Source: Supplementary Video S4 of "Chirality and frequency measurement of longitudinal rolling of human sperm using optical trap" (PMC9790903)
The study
The authors hold single live human sperm, from semen of patients seeking IVF, in a 1064 nm optical trap in fertilization medium at about 25 °C. They film the head's motion and judge tail orientation along the optical axis from the diffraction pattern.

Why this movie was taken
It is an example from the work on trap height, in which sperm were held at different distances above the lower glass surface of the chamber. It shows one trapped sperm in transmitted-light greyscale, without fluorescent markers, seen from below, in a single 90 x 90 pixel cropped panel. The paper says the centre of a trapped head lies in the focal plane, while most of the tail of a vertically held cell is out of focus. Patient and trap height are not stated. Recording was at 90 or 200 frames per second depending on the patient; which applies is not stated. Many frames in the file are repeats. No clock or scale bar; a typical head is 4–6 µm long.

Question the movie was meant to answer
How, if at all, does the trapped sperm move over time?

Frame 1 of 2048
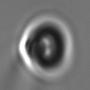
This is a single human sperm whose head is held by the laser while its tail stays free to beat. The head is packed with condensed chromatin, capped by the acrosome, and flattened like a paddle. Behind it, the midpiece mitochondria and glycolysis along the tail supply ATP to axonemal dyneins, which slide microtubules and bend the flagellum. In free-swimming sperm, those bends push the cell forward, and any out-of-plane component rolls it about its long axis. The trap blocks forward travel, so remaining flagellar torque and side forces should appear as turning, rocking or wobble of the head. Drag from the nearby glass may alter that motion, which is why trap height matters.

Here the head seems to stand roughly upright, seen end-on: its dark profile is a closed oval, longer one way than the other, as a flattened head's cross-section would be, and no tail lies sharply in the focal plane. The profile is lopsided, with a strong bright crescent and an angular edge on one flank, so the cell is probably tilted or its neck sits off axis. A faint diffuse band beyond that side could be out-of-focus flagellum. The oval's long axis and the crescent give orientation markers, but one still frame cannot show whether the tail is beating or the head turning.

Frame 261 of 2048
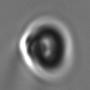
The trapped sperm keeps one overall heading and rocks about it, by more than a glance at scattered views suggests. The angular flank usually shifts by about 4 degrees from one recorded image to the next, and occasional swings carry it a little over 10 degrees to either side before it comes back, with no steady drift. The head's centre stays in place, within a few percent of a head length. A flagellum beating from side to side would push the head like this, each half-beat reversing the torque while the trap pulls the head back; Brownian motion in a soft trap could add to it. The streak beneath the flank opens and closes and the bright spots inside the head change, probably reflecting small tilts, since condensed chromatin should not rearrange this way.

The diffuse band stays beyond the same flank, consistent with a tail leaving obliquely there, which supports a tilted cell. Successive images all show nearly the same heading, so continuous rolling is not occurring in this interval.

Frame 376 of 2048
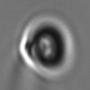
The sperm is still rocking about its held position rather than rolling, and one swing is now much wider than its neighbours. For most of the interval the angular flank shifts back and forth by several degrees. Just before the current frame it tips toward the diffuse band by about 20 degrees within a single step between recorded images, and it is back near its usual pose in the next. The head's long axis and inner bright spots lean in the same sense, so the whole head is probably twisting, with some change in tilt.

The diffuse band steepens as the flank tips and is more oblique when it returns. This strengthens the reading that the band is out-of-focus flagellum joined near that flank, with head and tail base moving together. Uneven, reversing swings would fit dynein-driven beats whose torque the trap and fluid drag oppose; a thermal contribution remains possible. The excursion is over within one or two images, so the motion is too fast for this sampling to give a beat frequency. The head stays centred, so the trap is holding against whatever thrust the tail makes.

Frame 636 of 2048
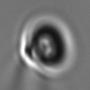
The sperm keeps rocking without rolling, but this interval brings stronger swings, and the current frame catches the cell still leaning in one of them. Around frame 549 the head leans toward its lower-end side by roughly 15 degrees from its mean heading, the bright rim breaks into short segments, and a bright spot opens beside them; within two or three recorded images the usual pose is back. From about frame 613 the lean recurs in several images, alternating with near-usual poses, as the trap's restoring torque and an opposing drive would produce.

The tail base does not follow every swing the same way. At the first lean the diffuse band turns more oblique, against the head's turn, so tilt out of the focal plane or bending at the neck probably contributes. In the current frame the band has steepened with the flank, as a simple twist of head and tail base together would do. The broken rim may be the neck region changing depth. Quick, alternating leans favour active flagellar bending over thermal wobble alone, although a beat cannot be followed in the out-of-focus tail.

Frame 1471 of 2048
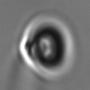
The trapped sperm makes its widest swings so far and still does not roll. After a quieter stretch, from about frame 949 to 989 its angular flank tips repeatedly toward the diffuse band, by about 10 to 16 degrees from the mean heading. Near frame 1077 the head turns by nearly 30 degrees between two successive recorded images and is back in the next. Smaller leans follow, then the rocking eases, and in the current frame the cell is near its usual pose with its centre unmoved. The trap therefore restores the heading within an image or two even after the largest displacement.

In most of these leans the diffuse band steepens with the flank, so head and tail base are probably twisting together; in at least one it turns more oblique while the rim breaks up, so neck bending or tilt varies as well. Uneven flagellar torque against the trap would explain this better than Brownian rocking alone, though the beat itself is not resolved. A faint, out-of-focus shadow lies beyond the flank and toward the head's upper end between about frames 1020 and 1100, then goes. It may be another sperm or debris; the widest swing falls while it is there, but the leans began before it arrived, so it need not be their cause.

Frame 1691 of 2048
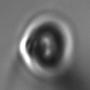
The trapped sperm makes another run of wide swings and recovers, still without rolling. Around frame 1573 the angular flank swings toward the diffuse band by more than 20 degrees, the bright arc splits into segments and the head leans with it. The lean persists in varying degree for three successive recorded images, the head returns, leans once more and then settles into smaller rocking. The band is a little more oblique in the first of these images and then steepens with the flank, so the neck angle probably changes as the head twists and tilts. Such recurring, clustered extremes suggest intermittent strong flagellar bending rather than random wobble alone, though they do not establish a rhythm.

A broad, dark, out-of-focus body then appears beyond the lower end, on the side away from the presumed tail. It nears, weakens briefly around frame 1661 and returns darker. It is probably another sperm or debris, perhaps drawn toward the laser, although a sweep of this cell's own tail cannot be excluded. As it nears, the head's dark profile looks larger and its inner streak fades. The head may be shifting in height or tilt, but the passing shadow could also alter its contrast; contact is not evident.

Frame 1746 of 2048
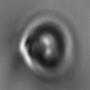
The trap keeps its hold while dark, out-of-focus material shifts around the sperm. Its shadow begins beyond the lower end on the side opposite the presumed tail, spreads below the head, and is strongest on the tail side by about frames 1721 to 1733. It then weakens into a broad haze along the bright flank and the lower end. The head keeps rocking throughout: the flank commonly turns 5 to 10 degrees one way and then back in the next recorded image, and its mean heading shifts only slightly toward the upper end. It neither rolls with the shadow nor leaves its position, so any push from the neighbour is too small to overcome the trap. So regular a reversal is hard to get from thermal wobble and fits a periodic flagellar drive sampled too coarsely to give its frequency.

The faint band was already visible while the shadow was on the other side, so a separate sperm or debris at another depth is more likely than a sweep of this cell's own tail. Its course could reflect laser attraction, its own swimming or local flow; the movie cannot choose between them. At the end, the flank dims and the inner spots brighten. This may be shading or a small tilt, and the haze now obscures the tail base.

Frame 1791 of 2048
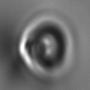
The trapped sperm stays about its usual heading, still rocking back and forth by about 6 degrees between recorded images, while the out-of-focus body or tail loop lingers beside it. Weak shading first lies near the lower end of the head. Darkness then deepens on the presumed tail side and stays there. A lateral patch and a lower one near the flank now appear together, consistent with a visitor beside this cell's own tail, but one curved flagellum crossing different depths could also produce both.

As the darkness settles there, the head's dark profile contracts at its lower end, its rim brightens and its inner spots soften. This partly reverses the earlier enlargement, probably through a small change in height or tilt, although neighbouring out-of-focus material could alter the contrast. Any added force has not freed or rolled the head. The tail itself shows no readable beat, although the head's quick reversals continue.

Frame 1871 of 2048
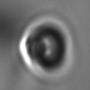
The trapped sperm rocks more quietly than before while the dark, out-of-focus material beside it changes, then it makes a small twist and tilt. The patch near the lower flank fades and the bright flank grows stronger, so part of the earlier dimming there was probably shading. The lateral patch does not leave: it lightens partway, deepens again around frame 1857 and lies more toward the head's upper end. This favours a separate sperm or debris shifting alongside, but a bend travelling along this cell's own out-of-focus tail remains possible.

As that patch deepens, the inner streak fades, the spots dim and the dark profile widens. The angular flank then tips by about 10 degrees away from the lower end in one step between recorded images, as a combined twist and tilt would produce, and about half of the turn remains in the current frame. Flagellar torque, a push from the neighbour or thermal motion could cause the turn, and the neighbour's shadow may account for some of the contrast change. The trap still prevents escape, and no rolling is evident.

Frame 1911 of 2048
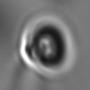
The sperm comes back from its last tilted pose, so that displacement was a temporary excursion, not a new resting orientation. The flank's corner tips several degrees toward the head's lower end, swings back almost to where it began, then tips toward the lower end again by stages, with small reversals, and is slightly further over in the current frame. The inner streak reopens, and the dark profile draws away from the flank and becomes a cleaner oval, so the head probably also changes tilt or height. This back-and-forth fits trap restoring torque working against uneven flagellar torque, but thermal rocking could still contribute.

The lateral dark material weakens, unevenly, while the diffuse band beyond the lower flank becomes clearer, close to where the presumed tail lay before the disturbance. This favours a separate visitor receding and uncovering this cell's tail, although a tail changing depth remains possible. A faint second shade shows at times beyond the head's upper end while the lateral one is still present, so there is probably more than one dark structure, or one that is extended. The head stays held, with no sign of rolling, and the beat remains unresolved.

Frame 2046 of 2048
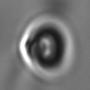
The trapped sperm goes on rocking to the end, and its closing pose is one extreme of that motion rather than a settled turn. The flank's corner swings toward the head's upper end by about 10 degrees near frames 1949 to 1973 and then falls back fully, leaning the other way around frame 2021. In the last recorded step it swings back toward the upper end by more than 10 degrees, to about the heading of the first frame. The diffuse band shifts modestly in the same sense and the inner streak changes width, so head and tail base probably twist together with a little tilt. Uneven flagellar torque opposed by the trap fits this repeated reversal, though a thermal share is not excluded.

As the lateral shading fades, a dark patch strengthens beyond the upper end and lingers. It grows in place while the lateral patch is still fading, and no shadow is seen crossing the space between them, so it need not be the same visitor moving round the head. It could be another sperm or debris, another part of one extended structure, or a distal tail loop at another depth; the band near the neck stays put. The movie closes on a held, rocking cell with no roll.

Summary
A human sperm head is held by the laser while its tail remains free. In a live cell, ATP-powered dyneins bend the flagellum, and the trap and fluid drag resist the resulting forces. Here the head's centre stays within a few percent of a head length and the head rocks about one heading; the tail base is seen only as a diffuse band beyond the angular flank. No clock is shown, so frame numbers serve as times. Typical steps between recorded images are about 5 degrees. Wider leans toward the band come in clusters, near frames 549 to 637, 949 to 1141 and 1573 to 1605; the largest, near 1077, turns the head by nearly 30 degrees and is undone by the next image. A faint shadow visits near 1020 to 1100. From about 1640, dark, out-of-focus material gathers below the head, then on the tail side; after about 1950 a separate patch darkens beyond the upper end. The head keeps rocking and ends near its starting heading.

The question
The sperm stays trapped and rocks back and forth, twisting and probably tilting, without rolling or net turning. Frames 1 and 636 show two poses of this rocking; frames 1691 and 2046 show the heading recovered. In about 500 images spread through the file the heading never strays more than about 25 degrees from its mean, so continuous rolling is not occurring. This differs from other movies of the study, in which trapped heads turn through all orientations, and from earlier work in which trapped sperm rotated under tail torque (PMC3926395). The answer remains partial on cause: the beat frequency cannot be read, and with trap height unstated its effect cannot be judged.

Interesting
First, the heading tends to resemble that of two recorded images earlier more than that of the preceding one, most clearly near frames 1700 to 1780. Passive, overdamped wobble in a trap should instead lose its memory smoothly. This favours a periodic flagellar drive, sampled too coarsely to give its true frequency. In other work, active trapped sperm oscillated rapidly while an inactive one barely moved (PMC10400645). Confidence is moderate; faster imaging, with immotile sperm trapped as a thermal control, would test it.

Second, head and tail base usually turn together, as at 636, but in some strong leans, as near 549, the band goes more oblique against the head's turn. The neck may therefore flex as well as transmit the beat; in mammalian sperm a deformable complex at the tail base couples beating to head kinking (PMC8217517). Confidence is low to moderate, because tilt can mimic both. Three-dimensional tracking would separate these.

Third, the head returns to nearly the same heading after every swing and while dark material lies close by. The trap may align the flattened, dense head, so that flagellar torque is too weak or too often reversed to roll it; a tail touching glass could also stop rolling. Confidence is high in the preferred heading, low in the cause. Rotating the laser polarisation and varying laser power and trap height would help distinguish these. The dark material may be other sperm, debris or this cell's distal tail; imaging several focal planes would tell.

